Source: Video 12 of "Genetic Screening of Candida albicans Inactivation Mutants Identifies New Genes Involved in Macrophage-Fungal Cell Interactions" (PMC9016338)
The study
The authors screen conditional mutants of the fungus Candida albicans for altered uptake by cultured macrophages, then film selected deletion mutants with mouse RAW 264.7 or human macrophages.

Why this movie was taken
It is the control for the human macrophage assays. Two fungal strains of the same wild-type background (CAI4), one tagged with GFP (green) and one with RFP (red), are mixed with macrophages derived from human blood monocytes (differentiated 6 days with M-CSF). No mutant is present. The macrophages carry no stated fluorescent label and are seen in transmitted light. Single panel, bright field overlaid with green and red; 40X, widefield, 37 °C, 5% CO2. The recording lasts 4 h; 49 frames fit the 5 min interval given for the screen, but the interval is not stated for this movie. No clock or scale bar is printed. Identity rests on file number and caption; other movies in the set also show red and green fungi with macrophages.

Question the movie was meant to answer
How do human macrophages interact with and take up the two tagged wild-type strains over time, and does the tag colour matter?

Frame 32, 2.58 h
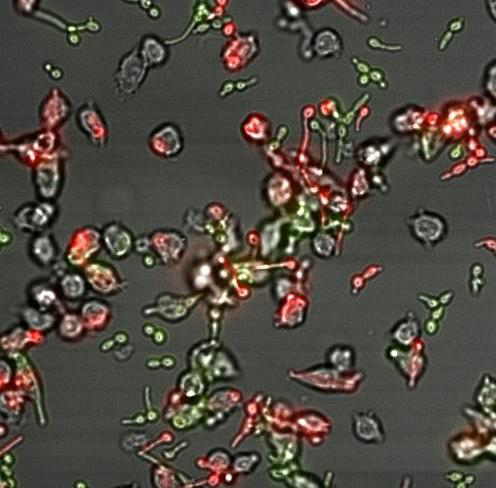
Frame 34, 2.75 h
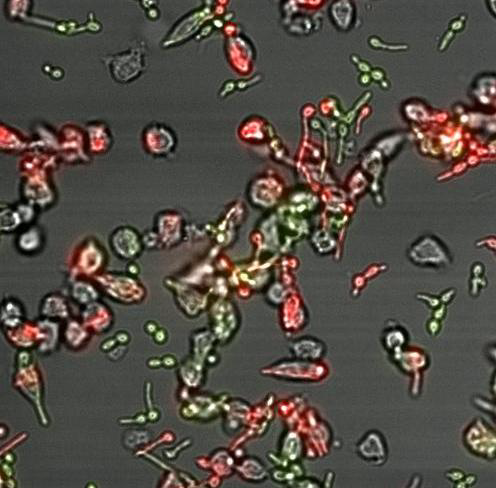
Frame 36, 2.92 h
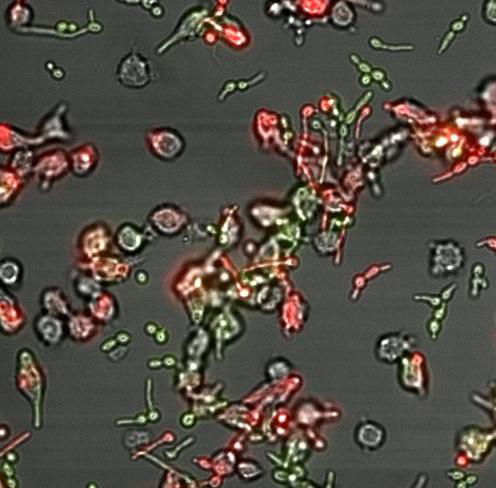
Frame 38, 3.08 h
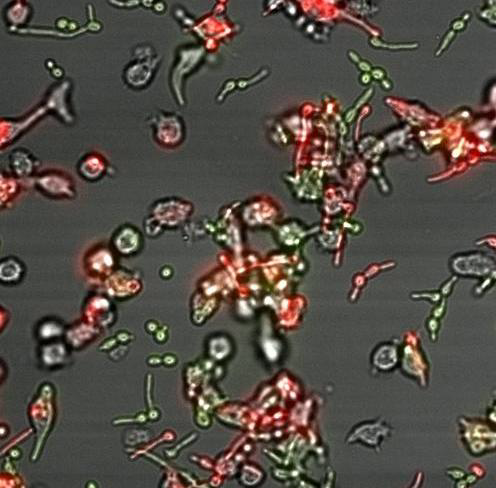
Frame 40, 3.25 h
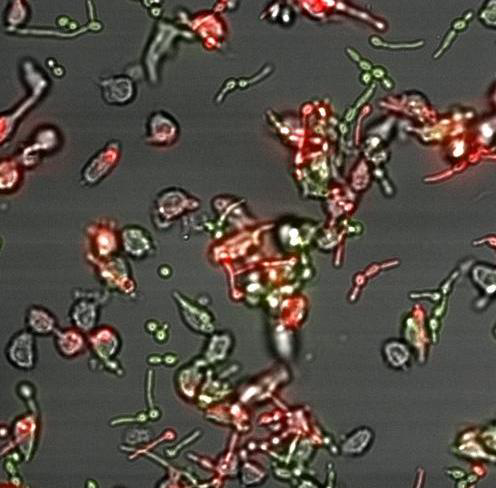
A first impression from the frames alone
Macrophages shuttle back and forth along filaments they cannot close over. Coverage of one end is followed by exposure of that end and coverage of the other, on targets of both strains. The right-hand host stays with its target for almost 2 h and alternates yeast end, tube and yeast end again. Partial hyphal uptake is usually pictured as a stalled cup with a stable actin cuff. A mobile, unsealed cup that searches along the target would be a different state. Movement is seen; the mechanism is inference.

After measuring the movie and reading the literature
A few macrophages reverse along filaments they hold
On three of six hand-picked Candida filaments (one with a human macrophage, two with mouse macrophages) the macrophage's body reversed direction along a filament it had not fully swallowed, but the pictures cannot show whether the filament was wrapped or just crawled along.

First, what could not be tested: the fungi are labelled, the macrophages are not, and there is one focal plane. Whether a filament is wrapped by an open cup or merely crawled along cannot be decided here. An automatic test of whether the yeast head is covered also failed, so that part is by eye.

Candida filaments often outgrow the macrophage that catches them. The reader proposed that such macrophages shuttle along the filament, on two examples. One of two holds.

On the right-hand red target, a macrophage takes the tube tip near 1.9 h and stays to the end. The yeast head is bare, covered at frames 34-35, bare at 36-41, then covered from 42. The first covering is weak, because the cell is rounded and the target foreshortened. The second is firmer: exposed tube rises from 0-5 to 10-16 px with little change in target length, beyond the 1.5 px click error and across thresholds apart from one low reading. A tube stub shows nearly throughout, so "alternates ends" overstates it.

On the lower-left green filament the macrophage holds the middle, carries the filament down, then slides once and joins a cluster. No reversal.

In four other distinct movies, four more targets were followed. Two in Video 4, with mouse RAW cells, reverse: one cell moves from 0.56 of the way along a filament to 0.33 and back to 0.53, and another lets bare tube swing 8, 43, 27, 46 px (frame 43, between 43 and 27, was unreliable). Single targets in Videos 5 and 10 do not clearly reverse, and Video 3 was only surveyed. Video 11 duplicates Video 10 in the frames compared. The total is 3 of 6, chosen by eye, so this is no frequency and supports no claim about human versus mouse cells or strains.

The supported statement is narrow: some macrophages move both ways along a filament they have not finished. Pull from neighbours and fungal growth contribute and were not separated. "Searching" is inference.

The source paper gives uptake rates, incomplete engulfment and outgrowth after 3 h; its text and Figures 4, 5, 6 and Supplementary Figures 1 and 2 follow no single target. Bain and colleagues in 2012 already filmed a macrophage stretching along a hypha and retracting. Another study found the actin cuff stable for at least 90 min. What remains new is repeated covering by one cell, on one target. Membrane, actin and outside-only staining in depth would decide whether a cup moves.

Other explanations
1. Crawling beside, over or under the filament without wrapping. For: the Video 4 grey cell is eccentric to its filament (strips). Against: red signal runs through the body outline in the right-hand cell. ~40% for at least some cases; not excluded.
2. Partial uptake followed by hyphal growth outward or one membrane retraction. For: the right-hand target goes from ~47 to ~57 px; the source paper says engulfed fungi extend out after 3 h. Against: the yeast head, which does not grow out, reappears and is covered again. ~20% as main cause.
3. Tilt, focus or rounding. For: frames 34-36 of the right-hand target are foreshortened (43-45 px). Against: the second covering lasts 8 frames at near full length. ~50% for the first covering, ~15% for the second.
4. Pull by neighbours. For: a second macrophage touches the target in 26-43 and it meets a green chain at 42-45. Likely contributes; not separable.
5. Host swapped between frames. Against: outline looks continuous in every frame 26-49. <10%.

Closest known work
PMC3430864 (Bain 2012; opened), nearest. Same: live partly engulfed Candida hypha, host stretches along it, membrane retracts, host survives, tip later taken by another macrophage. Differs: mouse J774.1, one advance and retraction. Left as new: renewed covering of the same end by apparently the same cell, seen twice on one target by eye, plus two RAW reversals.
PMC5897098 (passages read): unsealed frustrated phagosomes with an actin cuff lasting at least 90 min, also in human primary macrophages. Differs: stable cuff; actin is not seen here, so there is no proven conflict.
PMC8053999 (passages read): macrophages, including human, fold hyphae using actomyosin, with motility involved. Differs: folding.
PMC3305454 (passages read): uptake from yeast end, tube end, side or angle; impaired above 20 µm. Differs: no reversal in passages read.
PMC6549298 (asbestos; passages read): live partial uptake of fibres; no reversal in passages read.
PMC5943596 (filamentous Legionella): not opened, search abstract only.

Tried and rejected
1. Wide-band body width at the yeast end: contaminated by neighbours.
2. Head-region width as an objective test of yeast covering: failed, 21-24.5 px whether bare or covered.
3. Narrow band with jitter: usable for frames 26-46, not 47-48.
4. My earlier wording that the yeast end was uncovered and re-covered twice: wrong; covered twice, uncovered once between.
5. GFP lower-left filament as a reversal: rejected, carried then one slide.
6. Video 11 as replicate: identical to Video 10.
7. Targets in Video 5 and Video 10: no clear reversal.
8. Video 4 frames 38 (both targets), 43 and 49 (red hypha): unreliable automatically.

